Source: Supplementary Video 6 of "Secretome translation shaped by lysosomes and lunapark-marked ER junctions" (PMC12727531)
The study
The authors image single mRNAs in living cultured human cells to ask where and how mRNAs encoding secretory and membrane proteins are translated on the endoplasmic reticulum (ER).

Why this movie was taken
It is a drug-treated condition for a translation reporter, cytERM-SunTag-MS2, which encodes the ER-targeting and transmembrane part of cytochrome p450 fused to GCN4 (SunTag) repeats, with MS2 loops in the mRNA. U-2 OS cells stably express the reporter (doxycycline-induced) and both probes. Magenta: MCP-HaloTag, which binds the MS2 loops and marks mRNA. Green: anti-GCN4 scFv-sfGFP, which binds SunTag peptide; a green spot coinciding with a magenta spot is read as a translating mRNA. The cells were treated with puromycin, which stops translation; dose and time of addition are not given. Single merged panel, probably spinning-disk confocal. The printed clock runs from 0.0 to 30.8 s over 155 frames (about 0.2 s apart). The caption gives the scale bar as 1 µm, but this looks too small for the field shown, so scale is uncertain.

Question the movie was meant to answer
Under puromycin, do mRNA spots carry SunTag signal, and how do they move?

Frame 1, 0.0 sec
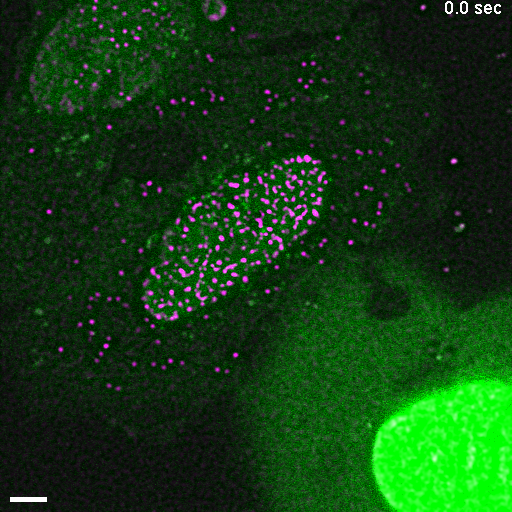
The system is ER-targeted protein synthesis in U-2 OS cells. Reporter mRNA is made in the nucleus and exported, and ribosomes then translate it. The cytochrome p450 segment emerges first and, as a signal anchor, can direct the nascent chain, and with it the ribosomes and mRNA, to the ER membrane. The SunTag repeats that follow bind many scFv-sfGFP molecules, so a translating mRNA should carry a bright scFv spot on its MCP spot. Puromycin enters the ribosome as a tRNA mimic and releases nascent chains. The movie therefore tests whether mRNAs lose SunTag signal and, if nascent chains help hold them at the ER, whether they move more freely.

The central cell already looks translationally silent: its scattered cytoplasmic mRNAs are discrete MCP spots, nearly all without an scFv partner. The scFv is mostly diffuse, with faint perinuclear patches that may be released reporter in membranes or autofluorescence. Its nucleus is packed with MCP spots and short clusters, probably transcripts awaiting export, though nuclear MCP alone cannot prove this. A neighbour contains far more scFv, concentrated in its nucleus, with few evident mRNAs, showing that expression varies between cells. The few overlapping spots beyond the central cell are ambiguous. One frame cannot show mobility.

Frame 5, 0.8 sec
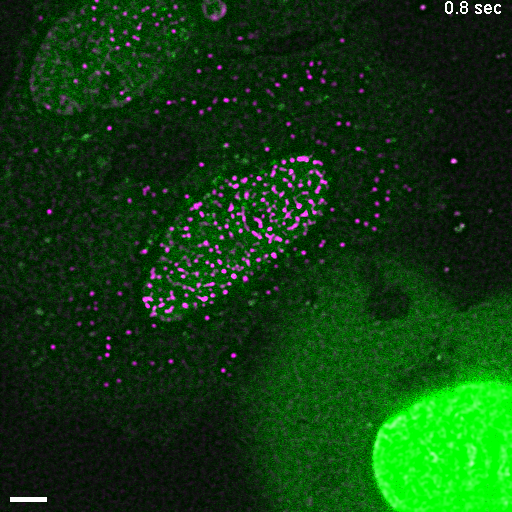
Most cytoplasmic mRNAs in the central cell are untethered and wandering. Within 0.8 s, the MCP spots above the nucleus and at both ends of the cell take up new arrangements, changing from one 0.2 s frame to the next without a shared direction. This suggests diffusion of ribonucleoprotein particles rather than motor transport. A few stay nearly in place, perhaps transiently bound or confined. The moving spots still lack scFv partners, as expected if puromycin has released the nascent chains that could anchor them to the ER, though without an untreated cell here, the cause is inferred.

Nuclear MCP particles are less mobile as a group than the cytoplasmic mRNAs. Many change neighbours or join and leave short clusters, so much of the clustering noted earlier is probably chance overlap among crowded particles, yet roughly 60 of the 140 or so resolved spots keep their sites across the interval. Much of this nuclear RNA may therefore be slowed by chromatin or nuclear bodies. A row along one nuclear end also persists, possibly held near the envelope, but no export is resolved. The overlapping spots beyond the cell do not move, which favours material stuck to the glass over translating mRNAs. The faint perinuclear scFv patches largely persist, independent of the mRNAs.

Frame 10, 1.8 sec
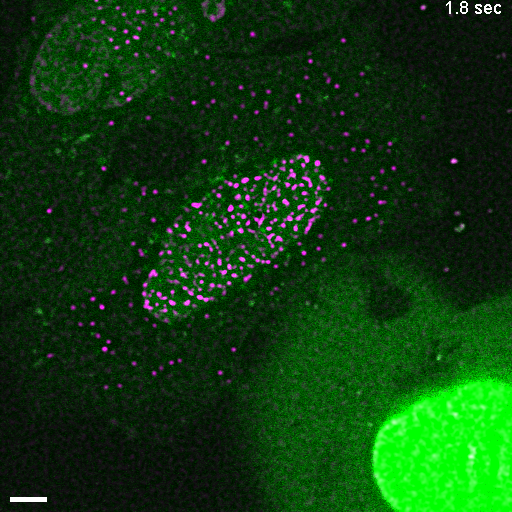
The reporter mRNAs keep diffusing and remain translationally silent. The loose row of cytoplasmic mRNAs beside the central nucleus breaks up within the second, yet mRNAs still occupy the same regions of the cell, as expected of random motion without net transport. Some probably also leave or enter the thin focal plane, so not every loss or gain is a sideways step. Mobility is mixed: a few MCP spots hold position or shift only slightly, but they too lack a clear scFv partner. Their slowness therefore need not mean active translation; confinement, binding independent of nascent chains or, for the most fixed ones, attachment to the glass could explain it.

Nuclear MCP particles are again a mixture: some reshuffle, but well over a third of the resolved spots keep their sites through the second, more than in the cytoplasm. The nucleus stays densely filled with a sharp edge, so the envelope confines the particles and no export is evident. The row at the nuclear end has become patchier, weakening my suggestion that those particles are stably held there.

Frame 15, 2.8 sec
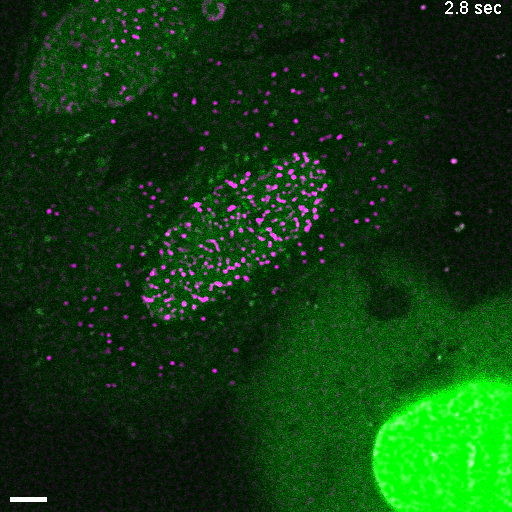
The reporter mRNAs remain silent and mobile, so the translation block holds. Cytoplasmic MCP spots rearrange at each time step without a shared direction and gain no clear scFv partner. Pairs and short streaks, such as those just beyond the upper nuclear end, form and dissolve within a frame or two. That fits chance encounters and movement during the exposure better than stable mRNA clusters. A few MCP spots, including one far out in the cytoplasm, barely shift and still lack scFv, again separating slow movement from translation.

In the central nucleus, one larger MCP focus on the long edge facing the upper neighbour stays put all second. It stands out by size more than by stillness, because dozens of smaller nuclear spots also keep their sites while others reshuffle between them. The focus could be a transcription site, where nascent transcripts stay tethered to slow-moving chromatin, or RNA held at the envelope. The many smaller held spots look more like finished transcripts or MCP assemblies slowed within the nucleoplasm. Nothing crosses into the cytoplasm, so export is not shown.

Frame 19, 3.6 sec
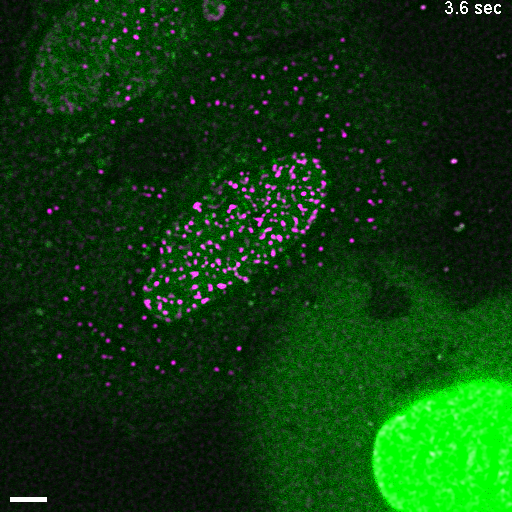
The reporter mRNAs stay translationally silent, and their mobility clearly depends on where they are. Above the nucleus, MCP spots rearrange at nearly every time step, and the pair beyond the upper nuclear end separates and is lost. By contrast, a small group beside the nuclear edge facing the scFv-rich neighbour shifts only slightly over 0.8 s. None of this group gains an scFv partner, so local crowding, or binding that needs no nascent chain, probably slows them. Residual ER attachment is possible, but the ER is not labelled.

In the central nucleus, the larger MCP focus at the long edge again holds position, and so do bright foci deeper inside and many fainter spots, so not every cluster is chance overlap. Interior positions make tethering at the nuclear rim unlikely for most of them. Several integrated reporters could give several transcription sites, but with some 60 held spots most are more likely transcripts caught in chromatin or nuclear bodies. No DNA marker tests this. No export is resolved.

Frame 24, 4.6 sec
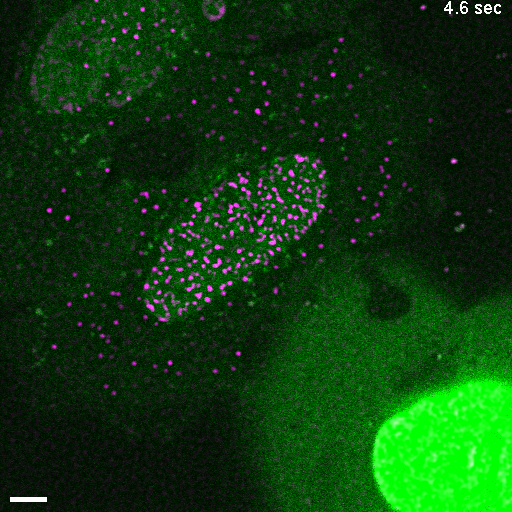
The reporter mRNAs remain silent and mostly free to move, with no cytoplasmic MCP spot gaining a clear scFv partner. A pair far out in the cytoplasm, on the side away from the scFv-rich neighbour, shows how mobility can differ even locally: one mRNA stays put while its companion leaves within a few time steps. Both lack scFv, so the difference is more likely binding or confinement of one particle than ongoing translation. The mRNAs beside the nuclear edge facing the scFv-rich neighbour still shift little, though some dim or drop out of focus. Elsewhere, short rows beyond the upper nuclear end form and scatter, as diffusion would produce.

In the central nucleus, the MCP focus at the long edge persists but varies in size and brightness, probably as mobile particles pass beside it. The deeper foci change shape, from compact clusters to arcs and separate spots, so my case for transcription sites there is weaker; they may be shifting groups of particles. No export is resolved.

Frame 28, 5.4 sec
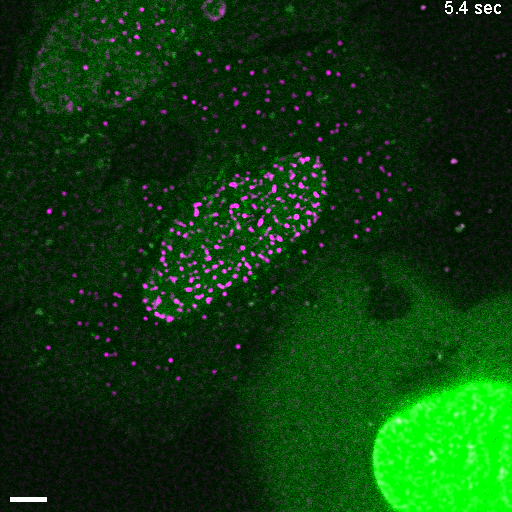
The reporter mRNAs stay silent, and over these 0.8 s their encounters with one another look fleeting. Beside the nuclear flank facing away from the scFv-rich neighbour, several MCP spots draw into a short streak, merge into one brighter spot, then separate again. An unusually bright spot between the central and upper nuclei lasts one time step before it is lost among fainter spots. Diffusing particles that briefly overlap would do this; stable mRNA assemblies would not. The three mRNAs by the nuclear edge facing the scFv-rich neighbour again barely shift, although one dims, and none gains an scFv partner, so local binding or confinement still explains them best.

In the central nucleus, the long-edge MCP focus holds position but stretches. One deeper cluster also recurs at the same site as an arc, so I dismissed it too readily: particles may gather around a fixed structure there, possibly a transcription site or nucleolar border. No export is resolved.

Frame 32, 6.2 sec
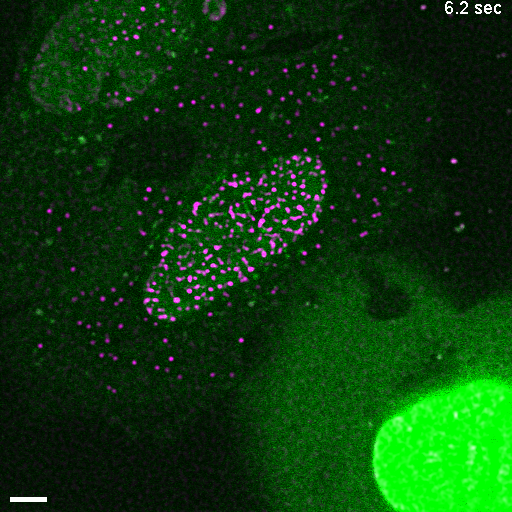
The reporter mRNAs remain untranslated and keep wandering, with no cytoplasmic MCP spot gaining a clear scFv partner. Above the central nucleus they reshuffle at every step, whereas the three mRNAs by the nuclear edge facing the scFv-rich neighbour stay within a small area, as does the steady one far out on the opposite side. Several MCP spots over the upper neighbour's nucleus also barely move, so slow particles are not peculiar to the central cell, though their depth is unknown. Slow behaviour lasting seconds without SunTag signal favours binding or confinement that needs no nascent chain.

In the central nucleus, the long-edge focus and one elongated interior focus hold their sites, along with many smaller spots; chromatin-tethered transcripts remain possible, but holding alone does not mark a transcription site. The interior arc breaks into separate spots, so it is less fixed. A stretch of nucleoplasm nearby stays sparsely occupied throughout, perhaps a nucleolus or dense chromatin that mRNA particles enter poorly. No export is resolved.

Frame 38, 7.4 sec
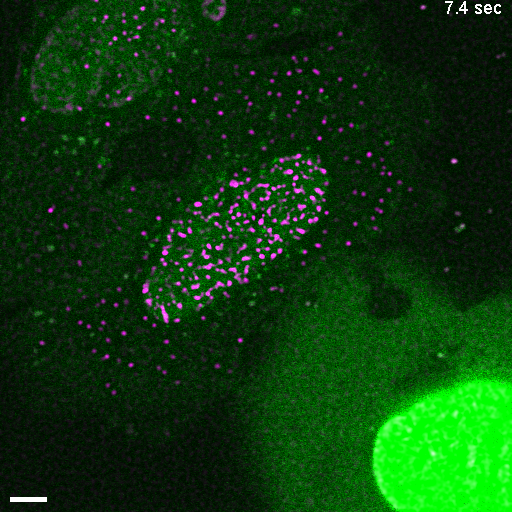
The reporter mRNAs remain silent, and binding or confinement of individual particles now looks scattered through the cell rather than limited to one patch. The three mRNAs by the nuclear edge facing the scFv-rich neighbour still hold their small area. So do single MCP spots in the cytoplasm below the nucleus, between the two nuclei and far out on the opposite side, while many others reshuffle at every step. None gains a clear scFv partner, so a nascent chain need not be holding them. ER, cytoskeleton or crowding could, but none is labelled. A bright mRNA also comes into view beside the upper neighbour's nucleus and lingers for several time steps, probably after entering focus.

In the central nucleus, the long-edge focus keeps its site and becomes more compact, still consistent with a transcription site. The elongated interior focus breaks up, re-forms and separates again, so I now doubt it is one tethered structure. No export is resolved.

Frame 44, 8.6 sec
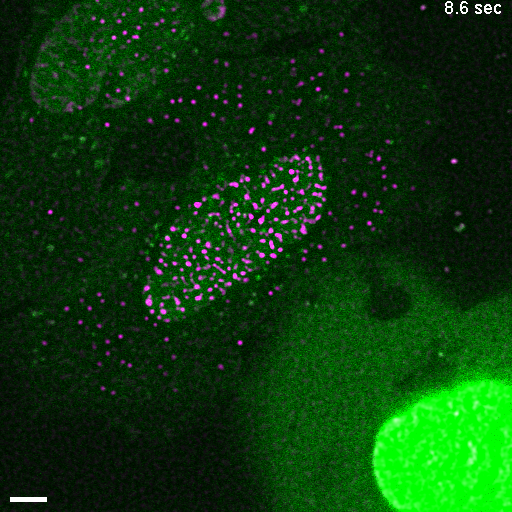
The reporter mRNAs remain untranslated, and slow and fast particles still coexist. Single MCP spots below the nucleus, between the two nuclei and far out on the opposite side have shifted only slightly in 1.2 s, while most mRNAs above the nucleus have rearranged. None gains a clear scFv partner. The bright mRNA that had lingered beside the upper neighbour's nucleus is gone, so its pause was temporary; it either moved off or left focus.

In the central nucleus, a streak at the lower tip gathers into a bright spot and then disperses within a few time steps, as crowded, mobile particles would. The long-edge focus stays put, and a second site farther along that edge also remains occupied, though it varies between a spot and a short row. In other mammalian cells, an mRNA usually passes a nuclear pore in under a second or so, so a focus lasting several seconds is unlikely to be one mRNA in ordinary transit. Tethered transcripts or RNA retained at the envelope fit better.

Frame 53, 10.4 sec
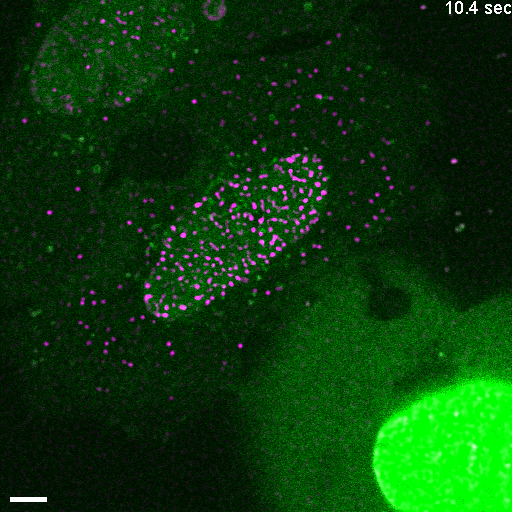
The reporter mRNAs remain untranslated, and the longer interval helps separate held particles from slowly diffusing ones. A freely diffusing mRNA should stray farther as time passes, yet the MCP spot far out in the cytoplasm has barely moved in 1.8 s and the one below the nucleus has shifted only slightly. Both seem held, although attachment to the glass is still possible. The spot between the two nuclei has crept a little toward the upper one, so it may be slowed or loosely confined. None has a clear scFv partner.

Most mRNAs above the nucleus have again rearranged. Several more become visible beside its flank facing away from the scFv-rich neighbour, but they are not seen leaving the nucleus, so sideways movement or entry into focus explains them as well as export does.

In the central nucleus, the long-edge focus persists, but so do some 50 smaller spots, so its persistence alone does not single it out as a tethered transcription site. Particles at both tips fall into brief ring-like arrangements, probably groupings of particles lining the nuclear edge.

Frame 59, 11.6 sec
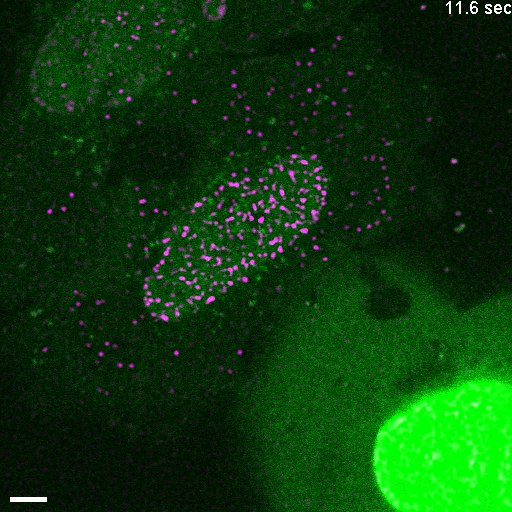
The reporter mRNAs remain silent, and the slow ones now differ from each other. The MCP spot far out in the cytoplasm and the one between the two nuclei hardly move in 1.2 s, so the latter's earlier creep was not sustained transport. The spot below the nucleus, which I called held, shifts by about its own width, so slow diffusion or a moving attachment suits it better than the glass. None gains a clear scFv partner.

Beside the upper nuclear end, on the side toward the scFv-rich neighbour, mRNAs keep occupying a loose arc, several at nearly the same sites. Perhaps an unlabelled structure binds them or limits where they can go, although particles exchanging between similar sites could look the same. Above the nucleus, mRNAs again rearrange widely.

In the central nucleus, the long-edge focus stays in place, as do many smaller spots amid the reshuffling ones, so the nucleus too holds part of its reporter RNA. No export is resolved.

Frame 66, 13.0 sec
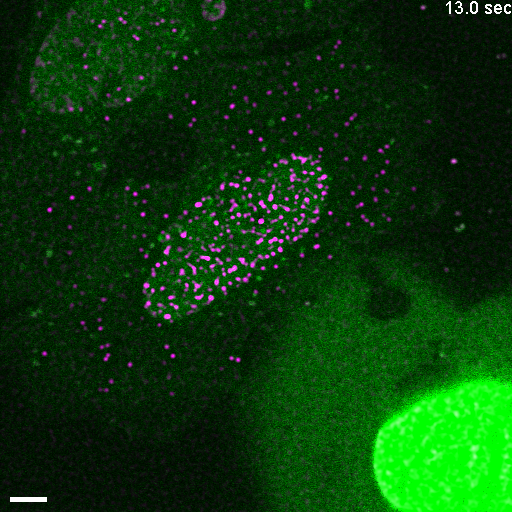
The reporter mRNAs remain untranslated, with no cytoplasmic MCP spot gaining a clear scFv partner, and some apparent order among them is dissolving. The loose arc beyond the upper nuclear end, toward the scFv-rich neighbour, opens into a scatter over 1.4 s. That weakens my suggestion that a fixed structure binds those mRNAs; diffusing particles that were briefly aligned explain most of it, though a few occupied sites recur.

The held particles stand out more clearly against this. The MCP spot far out in the cytoplasm and the one between the two nuclei have barely moved, while the one below the nucleus again drifts by a small step. By the nuclear edge facing the scFv-rich neighbour, one mRNA stays put while those nearby have shifted or been replaced, so holding acts on single particles rather than the whole group.

In the central nucleus, the long-edge focus keeps its site, and dozens of smaller spots do the same while others move among them. No export is resolved.

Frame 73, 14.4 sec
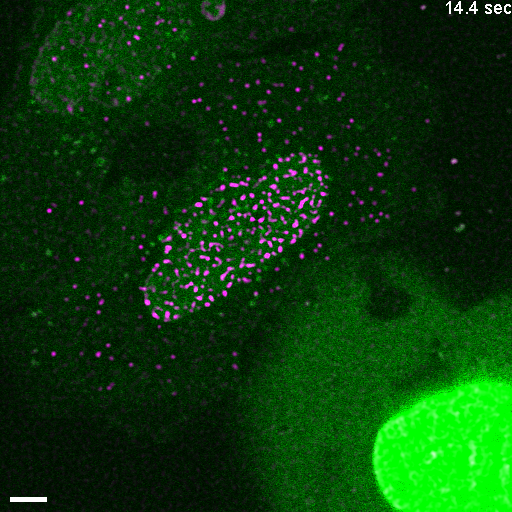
The reporter mRNAs remain essentially untranslated, and their mobility still ranges from free to nearly fixed. One held mRNA, close to the nuclear flank facing the scFv-rich neighbour, now partly overlaps a faint scFv spot. That scFv spot was already nearby and has drifted toward the mRNA, so a passing scFv-bearing body is more likely than new translation. No other cytoplasmic MCP spot gains a clear partner.

Below the nucleus, toward the scFv-rich neighbour, two mRNAs lying side by side move apart over 1.4 s and dim, so they were near one another by chance, not joined in one particle. The drifting spot nearby now barely shifts, which suggests it alternates between small steps and pauses, as a weakly bound or confined mRNA would. The spot far out in the cytoplasm still holds, as does one mRNA by the nuclear edge facing the scFv-rich neighbour. Several MCP spots over the upper neighbour's nucleus also keep their places, while mRNAs above the central nucleus rearrange widely.

In the central nucleus, the long-edge focus is present at every time step, and many smaller spots also keep their sites. No export is resolved.

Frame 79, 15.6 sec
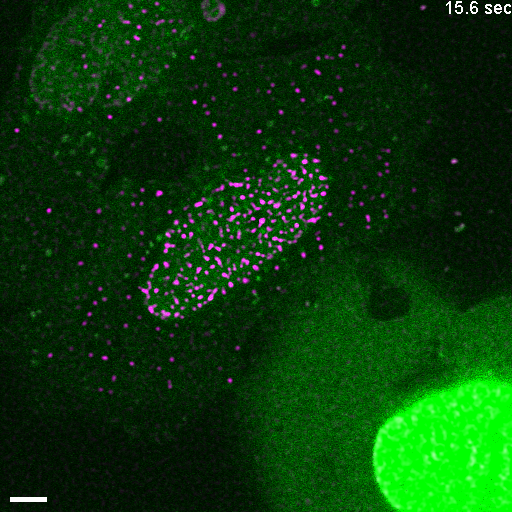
The reporter mRNAs still range from freely moving to nearly fixed, with no convincing sign of translation. The held mRNA near the nuclear flank facing the scFv-rich neighbour now lies almost under the faint scFv spot that drifted up to it. In a single frame the pair would pass for a translating mRNA; its approach argues for chance overlap, and whether the two stay together will tell. The spot far out in the cytoplasm has not moved, while mRNAs above the nucleus rearrange at nearly every step.

Beside the nuclear flank facing away from the scFv-rich neighbour, MCP signal gathers into a bright, elongated spot that lasts for several time steps. It may be two slow mRNAs lying close together or one particle carrying several copies; following whether it splits would help decide. Its brightness is in MCP alone, so it reports RNA content or overlap, not translation.

In the central nucleus, a ring at the lower tip opens within a few time steps, again suggesting a grouping of mobile particles. The long-edge focus keeps its site through this, as do many smaller spots. No export is resolved.

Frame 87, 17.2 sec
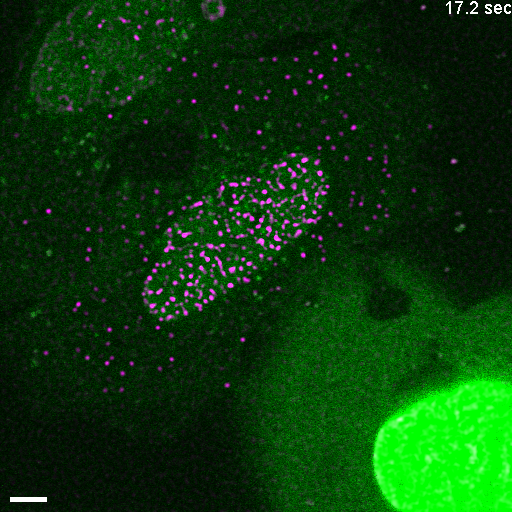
The bright, elongated MCP spot beside the nuclear flank facing away from the scFv-rich neighbour resolves into two mRNAs. It parts into two spots by 16.0 s, is a single bright spot again at 16.4 s, shows two once more at 16.6–16.8 s, and one mRNA remains there at 17.2 s. Two mobile mRNAs meeting repeatedly explain this better than one particle with several copies.

On the other flank, facing the scFv-rich neighbour, the held mRNA and the faint scFv spot coincide throughout. Residual translation cannot be excluded for this one particle, but the scFv reached it from elsewhere. No other cytoplasmic mRNA gains a clear scFv partner.

Above the nucleus, where most mRNAs rearrange, one MCP spot keeps its place throughout, so holding also occurs among the most mobile population. The spots far out in the cytoplasm, between the two nuclei and by the nuclear edge facing the scFv-rich neighbour also hold without scFv, while the one below the nucleus drifts again. Holding therefore still looks like a property of individual mRNAs and needs no detectable nascent chain.

In the central nucleus, the long-edge focus keeps its site but ends more elongated, and particles now outline a ring at the upper tip, probably by chance. No export is resolved.

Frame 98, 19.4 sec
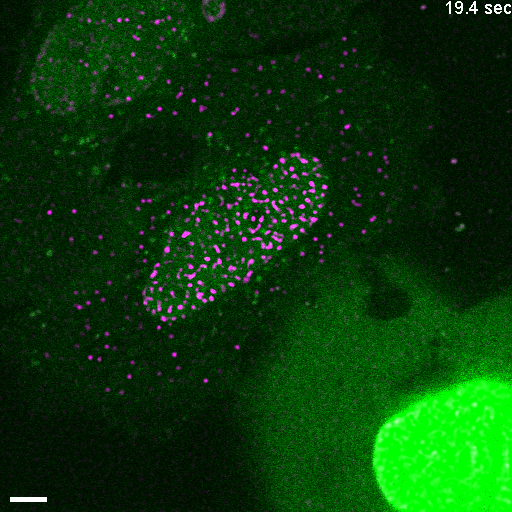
The reporter mRNAs show no convincing translation, and the held ones stay held while the rest roam. Over 2.2 s, the spots far out in the cytoplasm and between the two nuclei barely move, as does one by the nuclear edge facing the scFv-rich neighbour, all without scFv. Just outside the upper part of the nucleus, an MCP spot stays near one site from about 18.0 s, beside a faint, elongated scFv patch that was already there. Their centres end about 0.4 µm apart, so the mRNA has probably settled next to a membrane or vesicle rather than gained SunTag of its own. On the flank facing the scFv-rich neighbour, the overlapping scFv spot starts to slide past its held mRNA, which favours coincidence there too.

Below the nucleus, the drifting mRNA shifts again, and a second one appears to step steadily away from the scFv-rich neighbour. A run that short could be chance diffusion, and I would need a longer straight path to call it motor transport.

In the central nucleus, the ring at the upper tip breaks open, as a chance grouping would. The long-edge focus keeps its site, along with many smaller spots. No export is resolved.

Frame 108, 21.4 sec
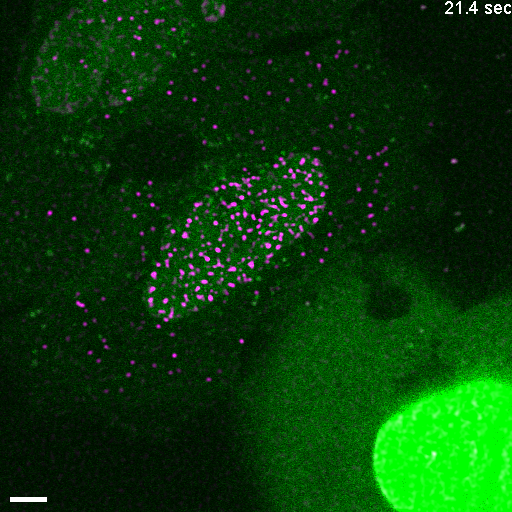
The reporter mRNAs beyond the lower nuclear end mix held and roaming particles like the rest of the cytoplasm: about half of those that can be followed end within about a spot width of where they began over 2 s, while others move off. This supports holding of individual mRNAs rather than a still region. The two mRNAs nearest the scFv-rich neighbour both end slightly closer to it, so the earlier steps away from it did not become a sustained run; that favours slow diffusion over motor transport.

The faint scFv spot that had overlapped a held mRNA beside the nuclear flank is gone by about 21 s, after sliding off it, while the mRNA stays. That parting, like its approach, fits a separate scFv-bearing body passing over the mRNA better than translation. Above the nucleus, one mRNA lingers from about 20.4 s beside a faint scFv patch. The patch was there before it and is broader than the MCP spot, so this too is more likely proximity than translation, though both could be near the same membrane.

In the central nucleus, the long-edge focus keeps its site, as do many smaller spots amid the reshuffling ones. No export is resolved.

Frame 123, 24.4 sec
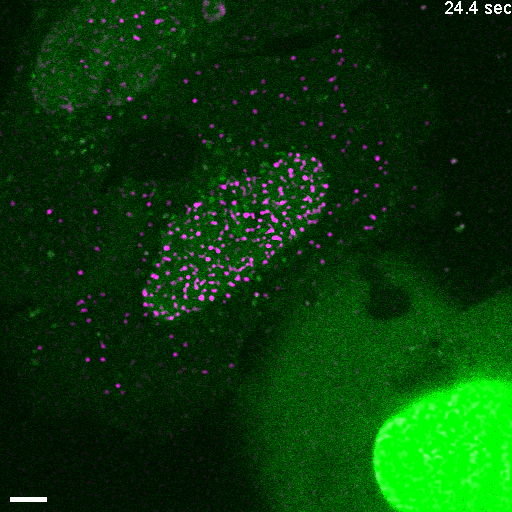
The reporter mRNAs show both long and short holding. Above the central nucleus, one MCP spot keeps its site for the whole 3 s. A second appears just below it by 22.0 s, stays until about 23.4 s, then is lost, as reversible binding or a brief pause in focus would produce. The far-out spot and two by the nuclear edge facing the scFv-rich neighbour also hold. None of these gains an scFv partner, so retention lasting from about a second to many seconds does not require a detectable nascent chain.

Beside the opposite nuclear flank, an mRNA comes to lie over a small scFv spot from about 22.4 s. The scFv spot had been sitting there without it for many seconds, so the mRNA has probably moved onto an existing scFv-bearing structure; SunTag made on that mRNA would have arrived with it or grown after it. Beyond the lower nuclear end, the mRNA nearest the scFv-rich neighbour disappears within 0.6 s and a bright streak gives way to fainter, separate spots.

In the central nucleus, the long-edge site stays occupied, among dozens of other held sites. No export is resolved.

